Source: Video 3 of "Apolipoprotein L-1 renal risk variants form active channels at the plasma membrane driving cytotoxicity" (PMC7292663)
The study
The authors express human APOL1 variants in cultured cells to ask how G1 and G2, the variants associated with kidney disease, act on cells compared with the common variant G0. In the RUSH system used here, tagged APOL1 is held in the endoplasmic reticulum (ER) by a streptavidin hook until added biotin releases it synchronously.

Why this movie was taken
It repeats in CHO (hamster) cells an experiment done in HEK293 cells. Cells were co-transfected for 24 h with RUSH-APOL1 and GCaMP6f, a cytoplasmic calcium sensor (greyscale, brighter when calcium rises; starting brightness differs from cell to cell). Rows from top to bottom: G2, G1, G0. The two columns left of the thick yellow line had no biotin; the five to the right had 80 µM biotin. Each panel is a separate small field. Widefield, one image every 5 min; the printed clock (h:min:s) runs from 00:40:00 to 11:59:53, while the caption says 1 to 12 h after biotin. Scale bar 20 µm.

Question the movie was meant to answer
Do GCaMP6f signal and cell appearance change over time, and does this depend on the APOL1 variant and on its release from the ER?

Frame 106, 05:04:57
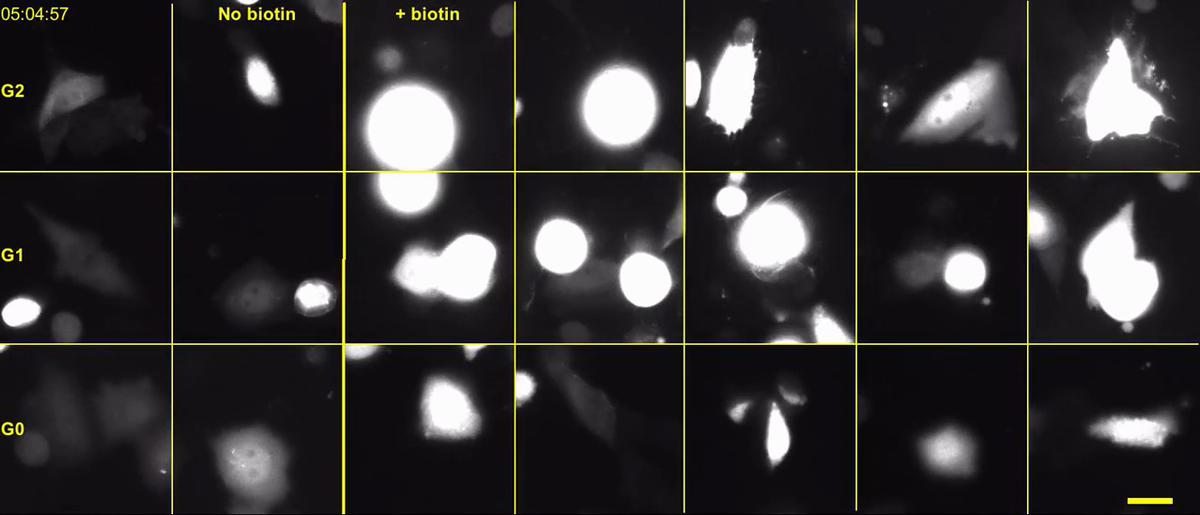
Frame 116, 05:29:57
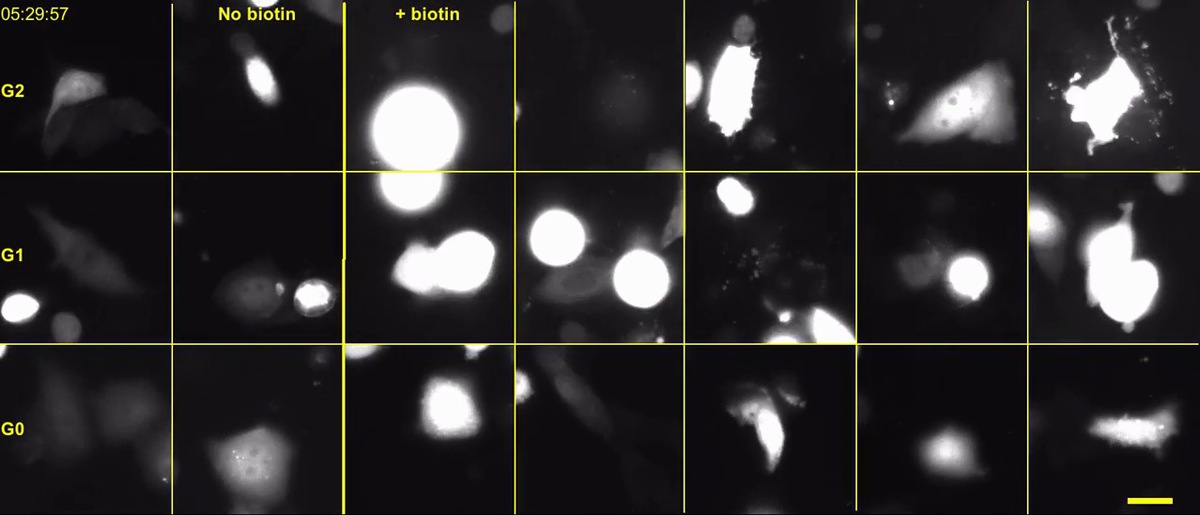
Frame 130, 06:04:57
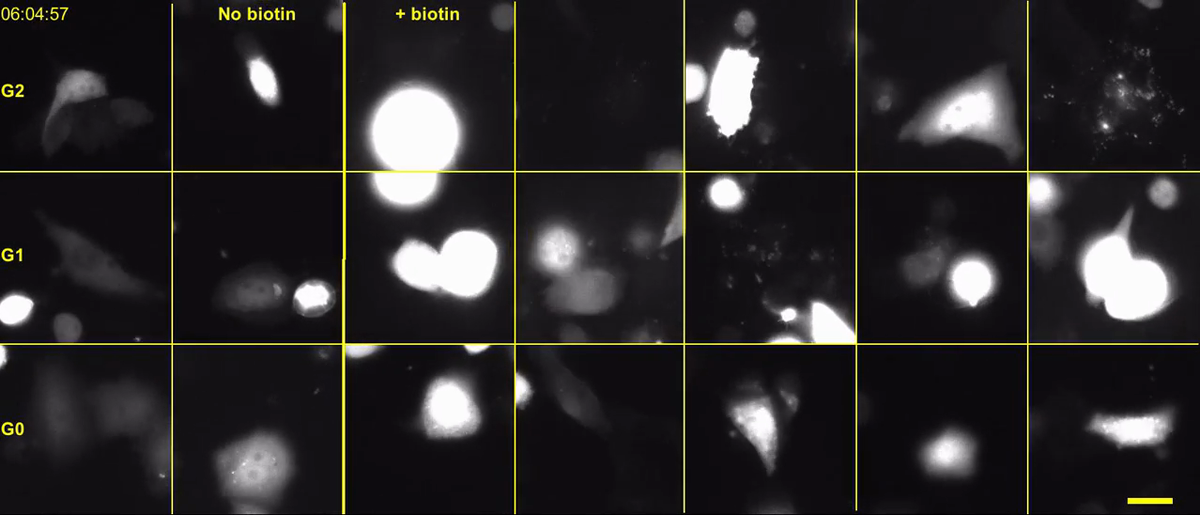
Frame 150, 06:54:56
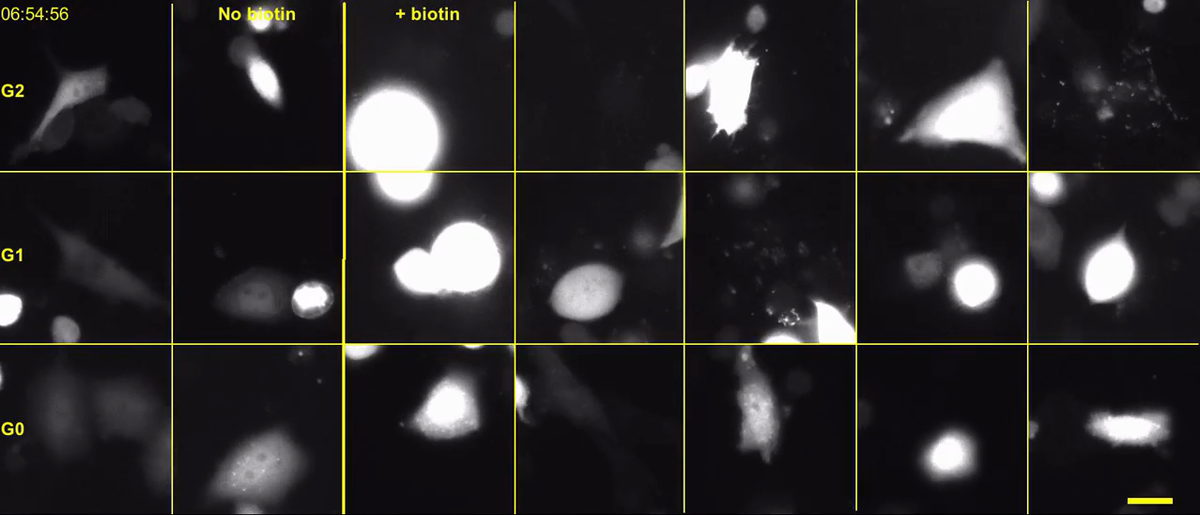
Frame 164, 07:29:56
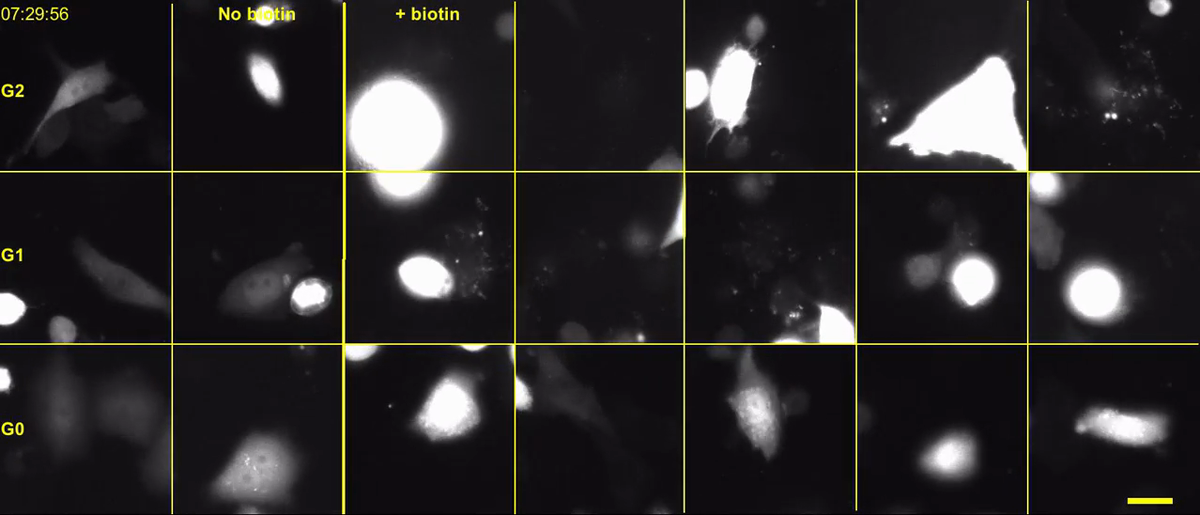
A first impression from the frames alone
A G1 cell rounds up and loses its dark nuclear outline about an hour before its calcium surges. Frames: at 05:50 the cell is still spread and dim, with a clearly darker nucleus. By 06:05 to 06:10 it is a smooth, evenly bright oval. It then brightens slowly to about 07:00, surges at 07:05 and is lost by 07:25. In this cell the shape change and nuclear filling come before saturating calcium, the reverse of the last spread G2 cell, which saturates and then contracts. Knowledge: GCaMP is usually kept largely out of the nucleus, and it can enter damaged nuclei. Inference: sodium-driven swelling, or a change in the nuclear barrier, could precede calcium overload. Alternatively, rounding simply stacks cytoplasm over the nucleus and hides it in widefield.

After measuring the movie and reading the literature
One G1 cell rounds before its calcium surges
One dim cell making the G1 form of APOL1 rounded up and lost its visible nuclear outline while its two touching neighbours burst, about an hour before its calcium signal reached the top of the display; a moderate brightening came with the rounding itself, so this one cell does not show that shape change or nuclear damage comes before calcium.

The cell is a flat, dim G1 cell touching two brighter neighbours. What the first reader saw is real, but it is one cell, and the proposed meaning is not supported. The decisive tests (a DNA or nuclear-envelope marker, sections, volume, sodium) cannot be run on this movie.

Sequence. The cell stayed spread for hours, with one brief calcium flash at 02:10. Its nucleus, mostly faint, became dark and sharply outlined from about 05:25, with a nucleus/cytoplasm ratio down to 0.69. The right neighbour burst at 05:55. At 06:00 the outline was gone (ratio 1.16). By 06:10 the left neighbour had burst too and the cell was a smooth oval, brightest at its centre (1.77). Signal then climbed from about 06:25, saturated at 07:05 and was lost by 07:20-07:25.

Order. Rounding leads saturation by about 65 minutes and the steady rise by 20-25. But total signal rose about 1.8-fold during rounding itself, and the cell had flashed earlier. This weakens 'shape before calcium'; the rise may be overestimated because the early outlines are partly hidden.

Meaning. Swelling before calcium is not seen: the footprint stayed near 3,200-3,900 pixels until saturation, then reached about 5,400. Nuclear entry is untested. Thickening cytoplasm can hide a nucleus in widefield, and the profile just after rounding is nearly a dome, though the single-step loss is fast for that. The coincidence with two lyses suggests lost attachment or confinement, but one event cannot show cause.

The strongest rival is cell division: a sharp nucleus disappearing within five minutes, then an hour as an oval. A weak, persistent central dip at frames 146-152 could be chromosomes, a retained nucleus or compression.

Generality. In this movie 12 of 15 judged released cells saturated while spread or angular. In Video 4, G2-2 rounded before its jump, but its calcium had already doubled and the paper's own trace shows earlier activity; G1-3 changed concurrently; G1-1 stayed elongated. Neither cell of Figure 6 video 1 rounded first.

Source and literature. The paper describes calcium, then swelling. Its CHO traces end at 6 h, before this surge. Figure 5 supplement 1 shows some swollen cells by 90 min without calcium in the same cells. PMC10904047 places cation flux upstream of calcium release; PMC5904127 describes GCaMP-filled nuclei in damaged neurons. What remains new is one late cell's sequence.

Conclusion: a real single-cell event, most likely ordinary rounding seen in widefield, with division a serious alternative. Low interest.

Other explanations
(a) Mitotic entry (rounding plus nuclear envelope breakdown) followed by death while rounded. About 26%. For: sharp nucleus, then filling in one 5 min step, smooth oval for ~65 min; a ~10% dim elongated central feature correlating between frames 146-152 (r 0.61-0.87). Against: no DNA marker, no cleavage; the feature could be a retained nucleus or persistent video compression; two-lobed shape at 158 follows irregular bulging; no dividing cell found as positive control in the frames viewed (where resolution was too low to decide).
(b) Nuclear barrier failure from APOL1 or calcium injury. About 9%. For: speed of filling. Against: widefield only, rounding suffices, and some unreleased G1 cells already show little nuclear exclusion.
(c) Sodium-driven swelling before calcium. About 4%. For: Fig 5 supplement 1 shows some G1/G2 cells swollen by 90 min, whereas the text puts first calcium detection in CHO at 1.75-2 h, though not in the same cells. Against: footprint flat until saturation; in FliCR traces calcium and depolarisation mostly start together. Volume not measured.
(d) Focus change alone. About 4%. Blur varies, but shape, solidity and centre brightness change together.

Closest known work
Nearest: PMC7292663 (source, passages and figures opened): same cells and sensor, calcium then swelling; what is left over is one late cell that rounds ~65 min before saturation. PMC10904047 (passages opened): G1 swelling of T-REx-293 cells via cation transport, blocked by VX-147, with Na+/K+ flux upstream of ER calcium release; no single-cell rounding or nuclear filling in the passages read. PMC5904127 (passages opened): GCaMP nuclear-excluded or nuclear-filled, filling linked to damage in neurons; slow and expression-dependent, not a 5 min step. PMC7529418 (listing only): nuclear membrane rupture mixes contents. PMC7186227 (listing only): a cytoplasmic protein reaches chromosomes after mitotic envelope breakdown, relevant to the mitosis rival.

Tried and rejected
My first reading that integrated signal was conserved through rounding came from halo-contaminated masks (183-210k early, solidity ~0.55, frame 130 unusable); hand ellipses contradict it with a ~1.8-fold rise, so I dropped it. The plate-like residual is reproducible but ambiguous. Radial profiles could not separate a filled from a retained nucleus. The ER mask of G1-3 in Video 4 was unstable, so its GCaMP mask was used. The automatic saturation list also flags partial bright centres and edge objects, so the 12 of 15 count relies on by-eye shape. No mitotic positive control was found. Literature searches showed no such sequence among returned titles; the search was limited. A check failed and was repeated as a check.

